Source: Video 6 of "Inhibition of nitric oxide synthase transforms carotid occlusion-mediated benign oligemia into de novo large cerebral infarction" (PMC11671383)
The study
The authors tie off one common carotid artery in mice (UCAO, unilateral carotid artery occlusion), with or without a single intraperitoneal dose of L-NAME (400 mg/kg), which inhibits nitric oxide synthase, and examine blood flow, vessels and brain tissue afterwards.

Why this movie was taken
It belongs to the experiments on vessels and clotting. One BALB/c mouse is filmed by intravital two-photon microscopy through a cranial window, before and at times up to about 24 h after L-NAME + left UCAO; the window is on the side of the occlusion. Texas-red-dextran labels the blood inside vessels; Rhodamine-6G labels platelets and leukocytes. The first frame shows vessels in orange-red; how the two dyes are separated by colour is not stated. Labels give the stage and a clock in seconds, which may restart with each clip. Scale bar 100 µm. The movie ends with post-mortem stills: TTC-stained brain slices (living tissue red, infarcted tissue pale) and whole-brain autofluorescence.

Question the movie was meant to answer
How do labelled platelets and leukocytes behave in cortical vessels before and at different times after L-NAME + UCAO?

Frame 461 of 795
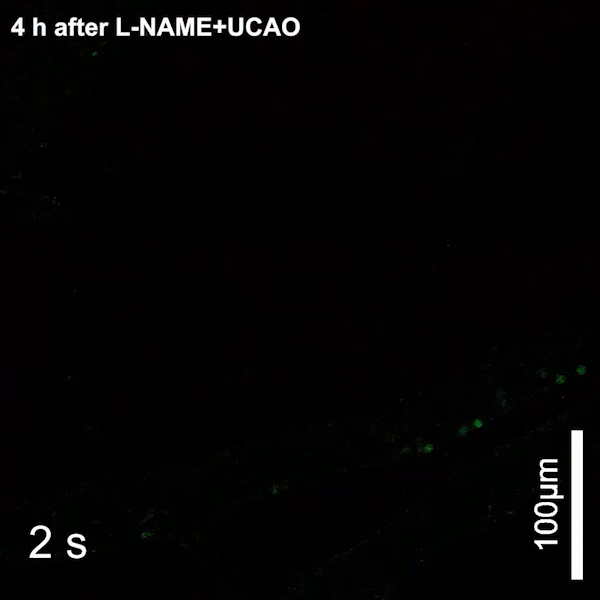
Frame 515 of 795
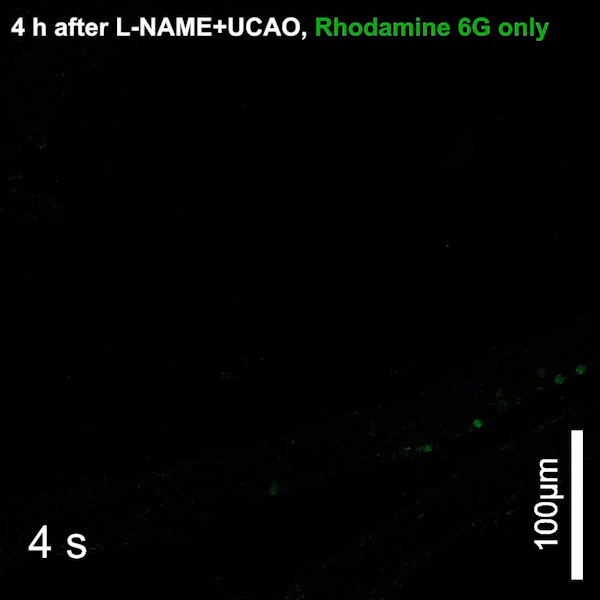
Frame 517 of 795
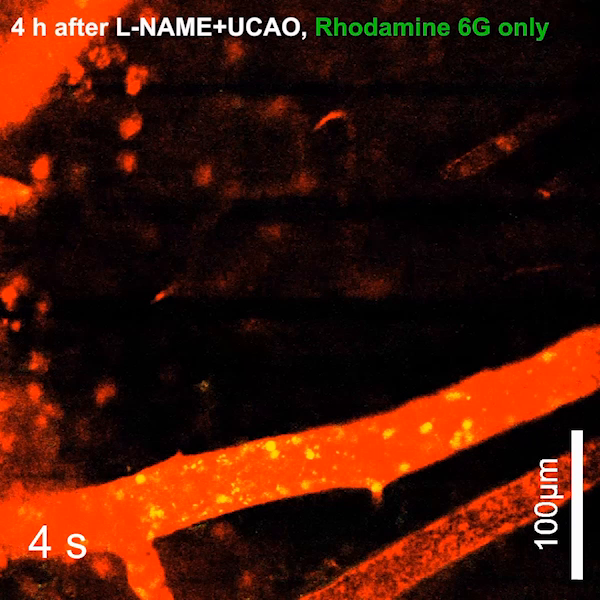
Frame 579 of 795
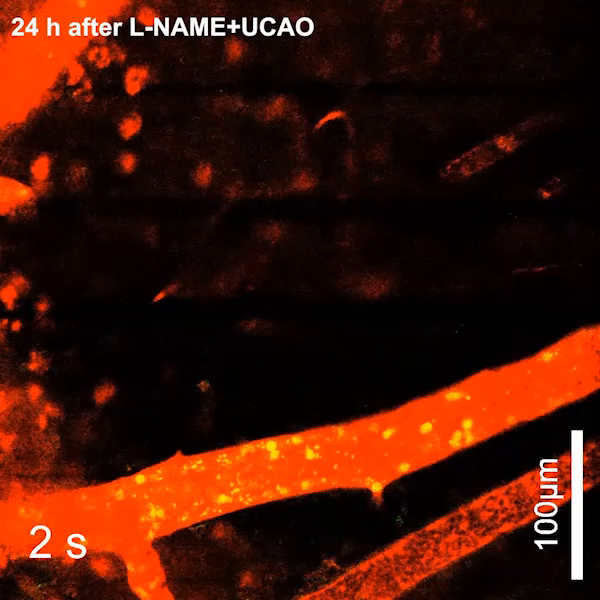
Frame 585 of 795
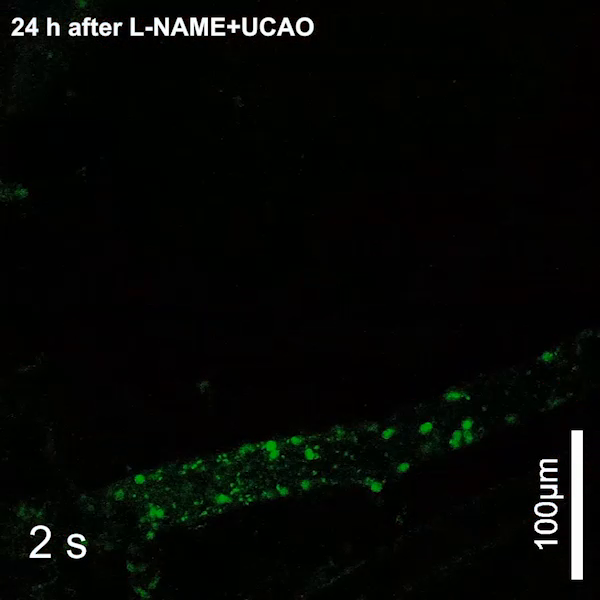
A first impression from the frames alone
A large vessel is packed with nearly motionless red cells although no adherent cells or clot are visible in it. Seen: dark red-cell-sized gaps fill the plasma and keep nearly the same pattern for about 2 s. The lumen is open, and no Rhodamine-6G bodies appear in it. Inference: this vessel stopped without a local labelled clot, so the cause is low inflow, constriction, an obstruction out of view, or raised viscosity from packed red cells. In this field stasis and adhesion occupy different vessels, which is awkward for a simple story in which adhesion in a vessel blocks that vessel.

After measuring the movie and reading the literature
Blood stands still in an unclogged brain vessel
In one mouse a day after the stroke-inducing treatment, red cells in a roughly 30 µm surface brain vessel creep at only about 0.3 µm per second with no labelled cells stuck inside it, but no small vessel in the same field shows passing cells either, so this looks like general loss of flow and not a stoppage special to that vessel.

Said first: the test that would decide the interpretation, red-cell motion in the adherent upper vessel, cannot be run, because its red channel is 98% saturated. Vessel type, upstream and downstream segments and clotting protein are also untested. Everything below is one mouse, one 24 h clip, one plane.

Seen. The lower of two paired surface vessels carries small dark gaps in bright plasma that stay in place. Its interior pattern still correlates at 0.87 after 56 frames and the frames are not a repeated still. It creeps about 0.3 µm/s along the vessel in 5 of 5 sub-regions while the upper wall and tissue structures do not move. In a control vessel of Video 5, similar gaps travel at 30-35 µm/s, so the method sees flow. The lower lumen holds no bright labelled bodies. The observation is confirmed.

The first reader concluded that stasis and adhesion occupy different vessels. Only half of that was measured. A second vessel with visible gaps, at upper right, also holds them, though less firmly (0.76-0.79 at the longest lag). Small segments flickering with passing cells number 21 of 24 before treatment, 16 of 42, 11 of 43 and 11 of 47 at 10 min, 1 h and 4 h, and 0 of 57 at 24 h. Some 24 h segments may be bright tissue bodies and not vessels. The upper vessel shows no passing green cells at 24 h, although pasted-in ones are detected; but it shows none at baseline either. General loss of flow in this infarcted field is the simplest account; that the upper vessel has stopped too is inferred.

Why cells stick in one vessel is probably vessel class. A mouse stroke study found adhesion exclusively in venules and never significant in surface arterioles. The source paper's Figure 5 places the cells in venules, and Figure 4C reports venous thrombi and no large arterial ones. The lower vessel ended about 35-40% narrower, the upper about 10%, but both narrowed early, so identity stays a guess. On this account the split is expected and does not embarrass the authors, who already invoke constriction and small-vessel clots.

A plug, spasm or low inflow out of view, and a dying animal, remain open; red-cell packing has no direct support.

The paper passages and panels read do not describe this column; S7 shows a granular vessel at 4 h, S8 stops at 4 h, and S9 is a non-infarcted still. What is new is a single instance of a known kind, plus a caution: cells called firmly adherent may partly be cells in stopped blood.

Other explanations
(a) Isolated arrest of the lower vessel while the adherent neighbour still flows (first reader's picture): about 0.15. For: the neighbour's flow was never measured. Against: 0 of 57 small segments flicker.
(b) Proximate cause is a plug, spasm or low inflow out of view: about 0.6 in total, not separable; this is compatible with the main explanation. Figure 4C microthrombi and Figure 5 constriction make each possible.
(c) Red-cell packing or viscosity as cause: about 0.1; haematocrit not measured, and stagnant unsaturated blood would look the same.
(d) Dying or dead animal during imaging: about 0.15. Tissue jitter is below 0.1 px SD at every stage and cannot test it.
(e) Repeated or heavily averaged frames: about 0.03.

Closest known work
Nearest opened: PMC8818753 (keyword passages): mouse MCAo with FITC-dextran and rhodamine 6G; leukocyte interactions exclusively in postcapillary venules, never significant in pial arterioles; infarct core described as no flow. Same: adhesion in one vessel class, arrest in core. Differs: transient MCAo. Left as new: a direct view of a nearly standing, unclotted red-cell column beside a cell-coated vessel at 24 h in the L-NAME+UCAO model, n = 1.
PMC8395146 (keyword passages): pial spasm after subarachnoid haemorrhage lowers flow while leukocyte plugging is infrequent; 3 h, haemorrhage.
PMC11671383 (source, opened): see above.
PMC5438556 and PMC11526934 (search openings only): venule-restricted adhesion; pial arteries, veins and adhesion after MCA stroke.
Six searches (36 include them) gave no closer match; absence is limited to these titles and abstracts.

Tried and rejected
Pattern correlation over all unsaturated vessel areas did not separate stages (0.94-0.97): fixed edges dominate; replaced by interior masks and per-segment counts. First diameter profile clipped at baseline; replaced by minimum chords. First lower-vessel mask included printed text; redrawn. Edge-inclusive 0.9 in Video 5 suggested stasis and was overturned by the kymograph. Tissue jitter as a sign of life: uninformative. Upper-vessel zero as proof of arrest: rejected, baseline is also zero. Green transients in the lower vessel to get flow direction: too few.

